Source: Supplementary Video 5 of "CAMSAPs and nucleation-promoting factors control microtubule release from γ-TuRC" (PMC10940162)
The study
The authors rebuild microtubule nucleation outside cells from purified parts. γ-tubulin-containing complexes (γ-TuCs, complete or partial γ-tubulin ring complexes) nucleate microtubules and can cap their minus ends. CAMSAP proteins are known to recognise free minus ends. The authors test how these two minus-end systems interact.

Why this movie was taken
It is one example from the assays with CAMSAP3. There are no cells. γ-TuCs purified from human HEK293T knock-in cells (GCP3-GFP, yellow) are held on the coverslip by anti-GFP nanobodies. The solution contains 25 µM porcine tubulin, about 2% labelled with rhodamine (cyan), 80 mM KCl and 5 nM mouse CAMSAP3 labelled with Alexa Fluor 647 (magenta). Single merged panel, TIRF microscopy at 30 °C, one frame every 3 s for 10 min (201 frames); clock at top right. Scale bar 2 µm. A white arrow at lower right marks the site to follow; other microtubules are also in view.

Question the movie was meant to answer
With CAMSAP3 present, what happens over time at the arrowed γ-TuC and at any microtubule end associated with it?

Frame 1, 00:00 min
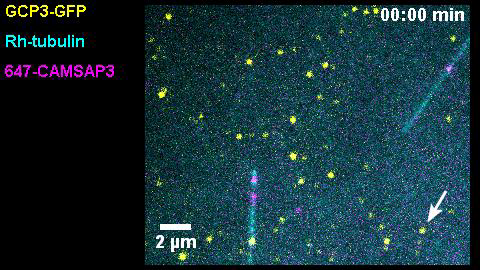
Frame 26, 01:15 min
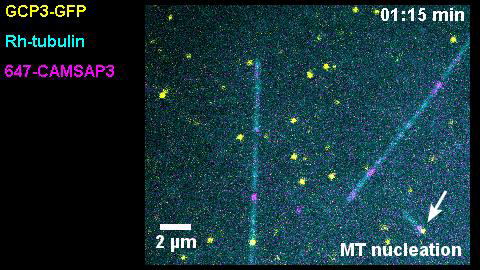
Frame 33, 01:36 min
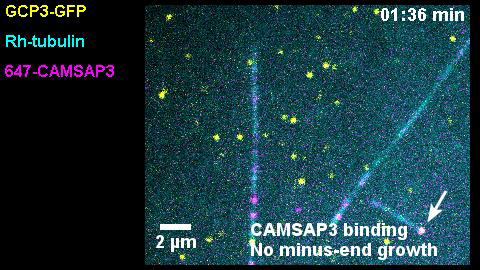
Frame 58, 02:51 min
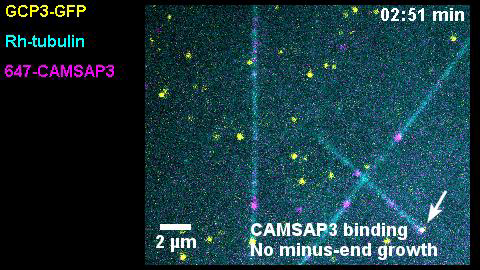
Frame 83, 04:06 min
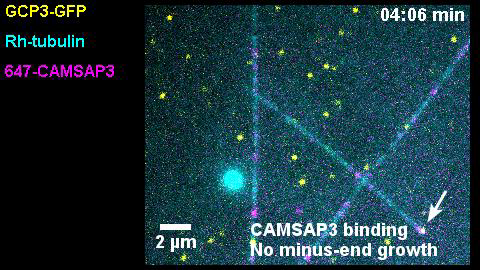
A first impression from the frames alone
CAMSAP3 visits the new minus end within seconds of nucleation, leaves, then settles. The arrowed complex is bare before nucleation. Polymer is first resolvable near 01:09, CAMSAP3 is at the base by 01:15, fades at 01:18–01:21, and persists from about 01:27. Such early arrival argues against slow loosening of an originally tight cap. Inference: the binding surface may be exposed from nucleation onward, through an incomplete or imperfectly closed ring. One event cannot exclude a chance lattice encounter for the first visit.

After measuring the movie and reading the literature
Early CAMSAP3 visit may be a lattice encounter
In the one event filmed here, the minus-end protein CAMSAP3 settles at the base of a new microtubule roughly half a minute after growth starts, and the brief earlier "visit" cannot be told apart from the passing contacts CAMSAP3 makes along the filament.

What cannot be tested comes first. This is one nucleation event at 3 s sampling in a merged, clipped video. It cannot show whether the minus end was open from birth or loosened later.

The first reader saw CAMSAP3 touch the base of a newborn microtubule, leave, and settle. The order of signals is real. Before growth the arrowed complex shows only leakage-level magenta, in 23 of 23 frames. At 72 s a bright CAMSAP3 spot sits about 1.1 um away while the base is bare; at 75 s a similar spot lies beside the complex; by 81 s it is gone. From 84-87 s the base becomes persistently positive. The 75 s spot is centred about 0.16 um up the filament from the later position, too little to resolve with confidence.

Is the touch specific to the end? Five-frame windows at five points on the same filament catch an equally bright visit with mean probability 0.39, or 0.30 in an earlier window. On the two older microtubules it is lower, 0.20 and 0.12, which weakens the case. The touch is within what lattice encounters can give, but not proved to be one; I put that reading at about 70%. The later signal differs: 97% occupancy against 13-24% elsewhere on the filament, so it is end-specific.

Back-extrapolated growth puts nucleation at 39-59 s, so the lag to settled binding is about 25-38 s, up to 48 s, assuming steady growth. In the CLASP2 part of Video 11 CAMSAP3 reaches the complex 18 s before the filament is visible, and the filament then appears already about 53 px long. First visible polymer can therefore be a late clock.

Among CAMSAP3-only movies, three timed events give 15-18 s (main), about 24-30 s (Video 4) and 40-80 s (Video 3) from first polymer; Video 7 gives a bound above 165 s. These are author-selected examples. They suggest broad lags, as does the paper's figure that about 70% of ends never recruit CAMSAP3 in ten minutes, but are no distribution.

The exposed-protofilament idea is the authors' own model (Fig. 8f), supported by PMC11099078. GFP intensity and counts do not single out incomplete rings for CAMSAP3 binding. Extended Data Fig. 3e appears to plot this event. No figure I opened plots the nucleation-to-binding lag. Ordinary result, low interest.

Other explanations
1. A true brief visit to an end open from the start, then rebinding (about 20%). For: spot within the diffraction limit of the base; 5-frame chance on older lattice is only 0.12-0.20. Against: distant spot 3 s earlier, up-filament offset, same-filament visit rate.
2. GFP leakage or noise (<3%) for f26: z 11.2 against 0 of 23 pre-nucleation frames at 9.4. It does explain z 5-7 at f24, f27, f28.
3. CAMSAP3 continuously bound but out of the TIRF field at f27-28 (about 5%). Against: GFP and polymer are visible in those frames.
4. For the settled event, exposed from nucleation or gradually loosened: untested. First visible polymer can mark nucleation late: in Video 11 (CLASP2, one event) CAMSAP3 is at the complex by 6 s, 18 s before the filament first appears already about 53 px long (roughly 3.8 um, scale by eye). Unlike the main movie, this event shows CAMSAP3 before any visible polymer; binding before nucleation is unlikely but not excluded, and CLASP2 was present.

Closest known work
Nearest: PMC10940162 (source, opened). Same: the event, its kymograph, lattice streaks and the exposed-protofilament model. Left as new: only a nucleation-to-binding lag for this one event and the lattice control for the early visit.

PMC11099078 (opened). Same: CAMSAP2 prefers the gamma-TuRC-capped minus end; the ring is only partially closed with misaligned protofilaments. Differs: Xenopus extract microtubules, CAMSAP2, no arrival kinetics in the passages read.

PMC9998277 (opened). CAMSAP3 D2 region binds lattice, preferring expanded lattice. No gamma-TuRC in the passages read.

Abstracts only: PMC7280788 (human gamma-TuRC stably caps ends and is asymmetric), PMC9930161 (stays on nucleated microtubules for tens of minutes), PMC6868217 (CKK minus-end recognition).

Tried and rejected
- First GFP localisation was wrong, caught on caption text; redone in a check.
- First length fit was captured by captions; redone with restricted angles. f23 and some lengths remain noisy.
- Automatic traces in a check hit the arrow (Video 4) or a wrong spot (Video 3). Video 4 was redone; Video 3 was read by eye.
- Video 4, f111-112: weak magenta near the base on the lattice side just before settling (z 6.6, 7.7). Not counted as a visit; it does not clearly leave.
- Video 6 second microtubule: old CAMSAP3 stretch next to the site, lag not measurable.
- Video 7 nucleates before the movie starts: lower bound only.
- CDK5RAP2 and chTOG parts of Video 11 not timed.
- Background point (88,440) in a check was positive in 10-15% of frames and is probably too near a filament; the other four gave 0-1%.

